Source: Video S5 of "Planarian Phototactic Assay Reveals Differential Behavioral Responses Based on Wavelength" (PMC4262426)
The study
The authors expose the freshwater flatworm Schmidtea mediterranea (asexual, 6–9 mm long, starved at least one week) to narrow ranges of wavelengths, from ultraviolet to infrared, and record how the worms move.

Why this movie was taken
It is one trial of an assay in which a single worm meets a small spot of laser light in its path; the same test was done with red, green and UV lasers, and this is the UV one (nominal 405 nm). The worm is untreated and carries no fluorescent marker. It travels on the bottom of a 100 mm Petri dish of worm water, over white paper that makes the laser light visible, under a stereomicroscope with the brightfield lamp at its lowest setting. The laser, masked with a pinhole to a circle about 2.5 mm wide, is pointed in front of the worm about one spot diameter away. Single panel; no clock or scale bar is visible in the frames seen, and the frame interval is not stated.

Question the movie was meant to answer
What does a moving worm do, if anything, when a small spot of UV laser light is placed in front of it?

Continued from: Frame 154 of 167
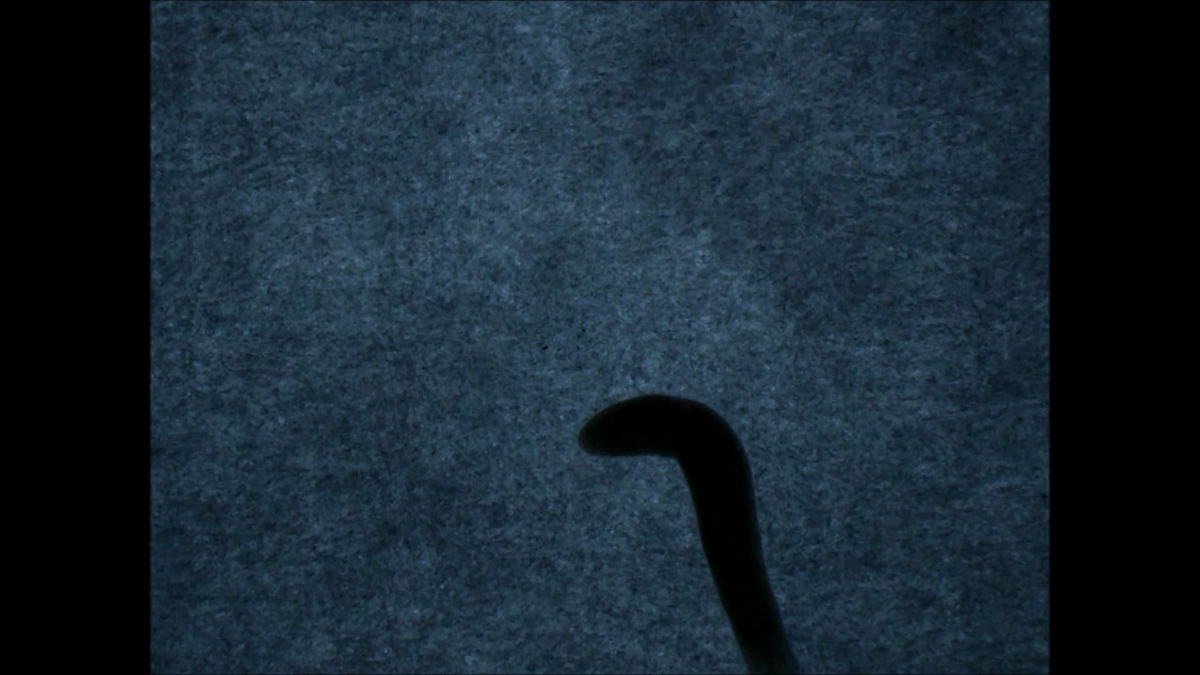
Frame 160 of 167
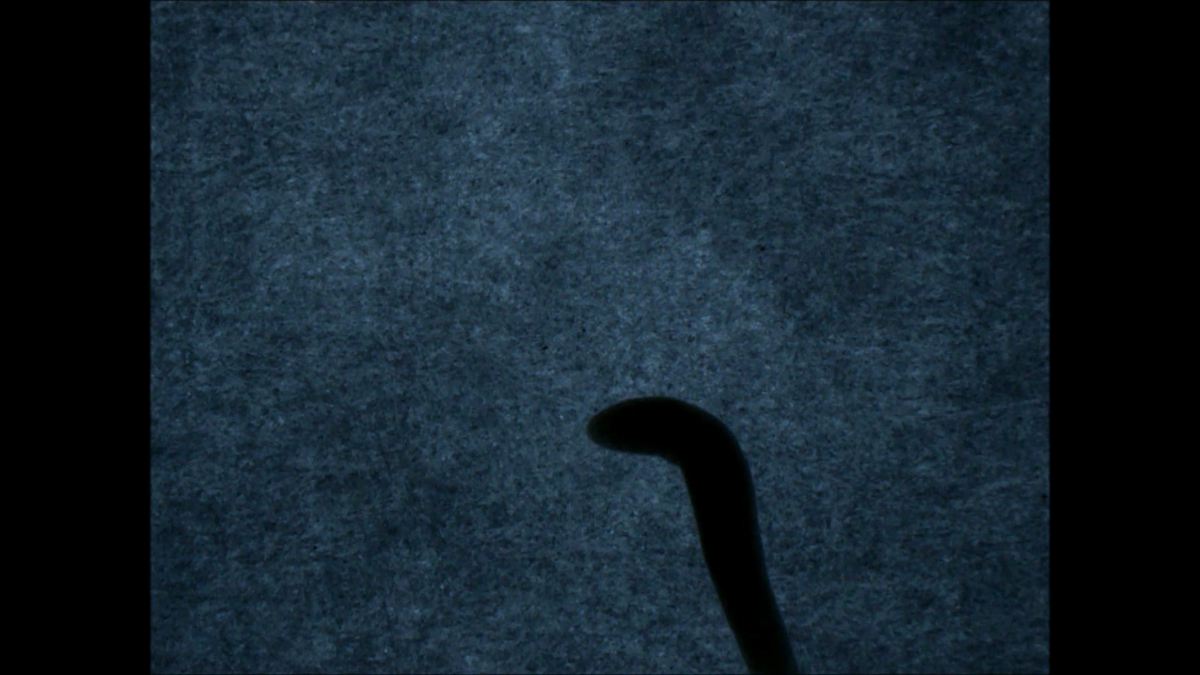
The worm keeps gliding away along its departure course after the UV light has gone, and its rear follows the front. In the one visible step the tail tip draws slightly toward the bend and swings outward again by about as much, so the inner angle opens a little past a right angle. The paler tissue at the field edge gives way to darker, thicker trunk, which fits the body sliding forward behind the unseen head. Ventral cilia probably still supply the drive, while right-side longitudinal muscle in the bend goes on relaxing. A small fold on the concave flank suggests that the body wall there is still somewhat compressed.

This second step in darkness, with no sign of reversal or recoil, adds some support for a departure that does not need continuing UV input. It cannot separate a committed motor program from lingering sensory activity, or from simply gliding on along the new heading.

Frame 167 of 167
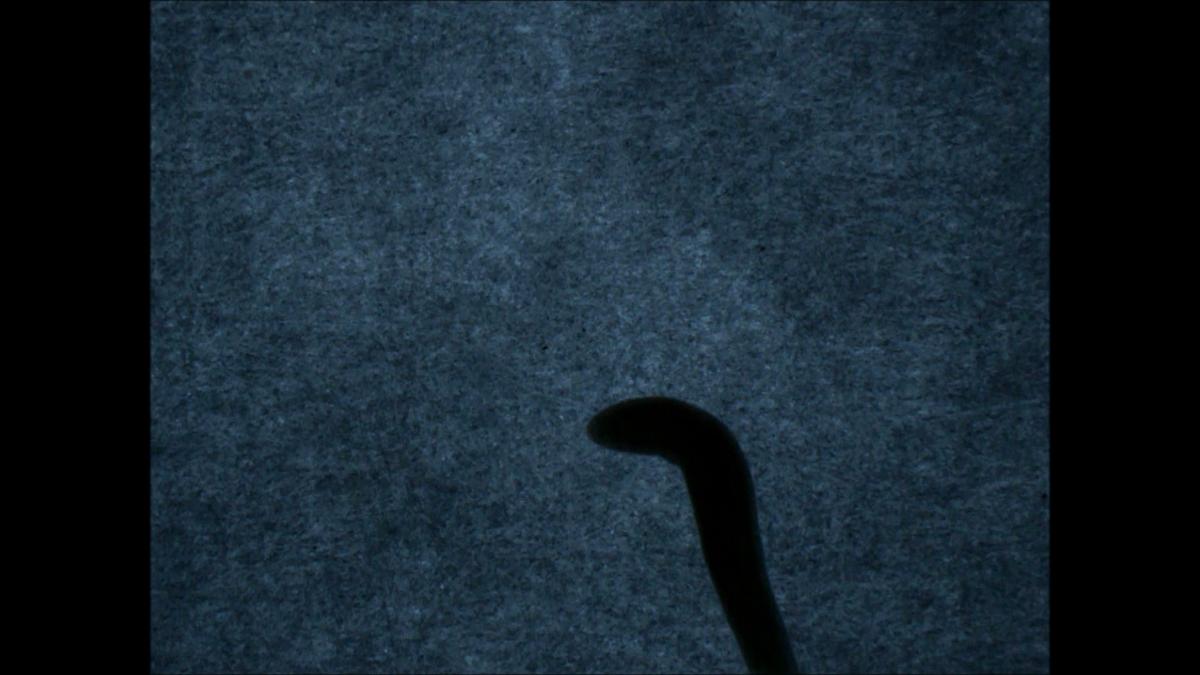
The worm does not visibly change over this last interval: the tail, the bend and the trunk at the field edge all keep the same positions, and the UV light stays off. These are most likely repeats of one video frame, as in earlier runs, so the stillness is no evidence that the cilia have stopped or that the worm is resting. It adds no further test of whether departure persists without light.

The trial therefore ends with the worm's front out of view on a heading away from where the spot had been, and its rear still unfolding from the turn. The movie as a whole supports avoidance: a right turn of about 180° that began just after the spot's dim outer glow lit the head, before the bright halo reached it, then continued gliding. The body shortened by about 14% during the turn and recovered during departure, without the repeated contractions of scrunching. One worm in one trial cannot show whether eyes or skin detected the UV, nor exclude a coincidental turn.

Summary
*S. mediterranea* senses light through its eyes and, in other work, through eye-independent body responses. Brain and body-wall circuits turn this input into steering by longitudinal muscle, while ventral cilia normally supply thrust. Cilia and muscle activity are inferred here.

The worm starts extended and gliding (frames 1–10), and the UV spot appears ahead by frame 10. It bends slightly left, then keeps approaching (16–39) while the dim glow around the spot begins to light its head. By frame 51 it swings its head right by about 40°; the turn becomes a hook by 63 and a full reversal by 75, overshooting by 82. Meanwhile the body shortens by about 14% and thickens, and the tail's advance falls to about half its earlier pace. The trunk then feeds round the bend while the head travels away (88–112). From 118 the front curves mildly left, from 124 the hairpin opens, and by 147 the body has nearly regained its length. The head leaves the field and the light disappears by 154; the rear is still unfolding at 160–167. The worm never shows the repeated contractions of scrunching. New images come about every six frames, so steps can be compared, but the unstated interval prevents absolute speed or latency.

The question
In this trial, the worm turns away before entering the bright spot, reverses course by about 180° and glides off. The movie shows that behaviour clearly: approach at 39, strong turn at 51–75, departure at 88–147. It only partly answers whether UV caused it. The turn begins in the image after the light on the head is strongest, which favours avoidance over casual scanning, but this is one worm, with no light-off control in the movie, and the hand-aimed spot moved during the turn. The earlier left bend (16–27) is too small to count as a response. This movie alone cannot compare wavelengths or separate eyes from skin. In the companion trials the red-laser worm glides through its spot, and the green-laser worm goes up to the edge of the glow and bends round it. Other work with this assay found that over 80% of worms turned at least 90° from near-UV and none crossed it, and that removing both eyes did not reduce the response [PMC5536891].

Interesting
1. The bright halo never reaches the head, but its dim outer glow does: light on the head rises from 33, is strongest at 45, and the turn follows by 51. Dim near-UV at the head may therefore suffice. Moderately sure, because the camera's response to 405 nm is not calibrated. Map irradiance at the head, and compare intact, eye-ablated and *TrpA*-RNAi worms.

2. The glow on the head is back to its starting level by 63, yet the head turns on through another 80° or so, at about 20–40° per new image, and overshoots (82) before bending left (118–130). This could be a committed motor program followed by course correction, or continuing input from skin near the light. Low to moderate confidence. Switch the laser off at set turn angles, many times, and see whether the reversal completes.

3. The body shortens once during the turn and lengthens slowly afterwards (45–147). Longitudinal muscle may contract along much of the body, beyond the one-sided bend, in a mild retreat below the threshold for scrunching. The shortening is clear; the reason is a guess. Compare length during UV turns and spontaneous turns of the same angle.

4. The bend stays near one place in the dish while the trunk passes through it, then the tail swings outward (124–160). Contraction may pass backward along the right side and later relax, although pull and stiffness could contribute. Track body landmarks at a known frame rate in worms with impaired cilia or reduced muscle activity.

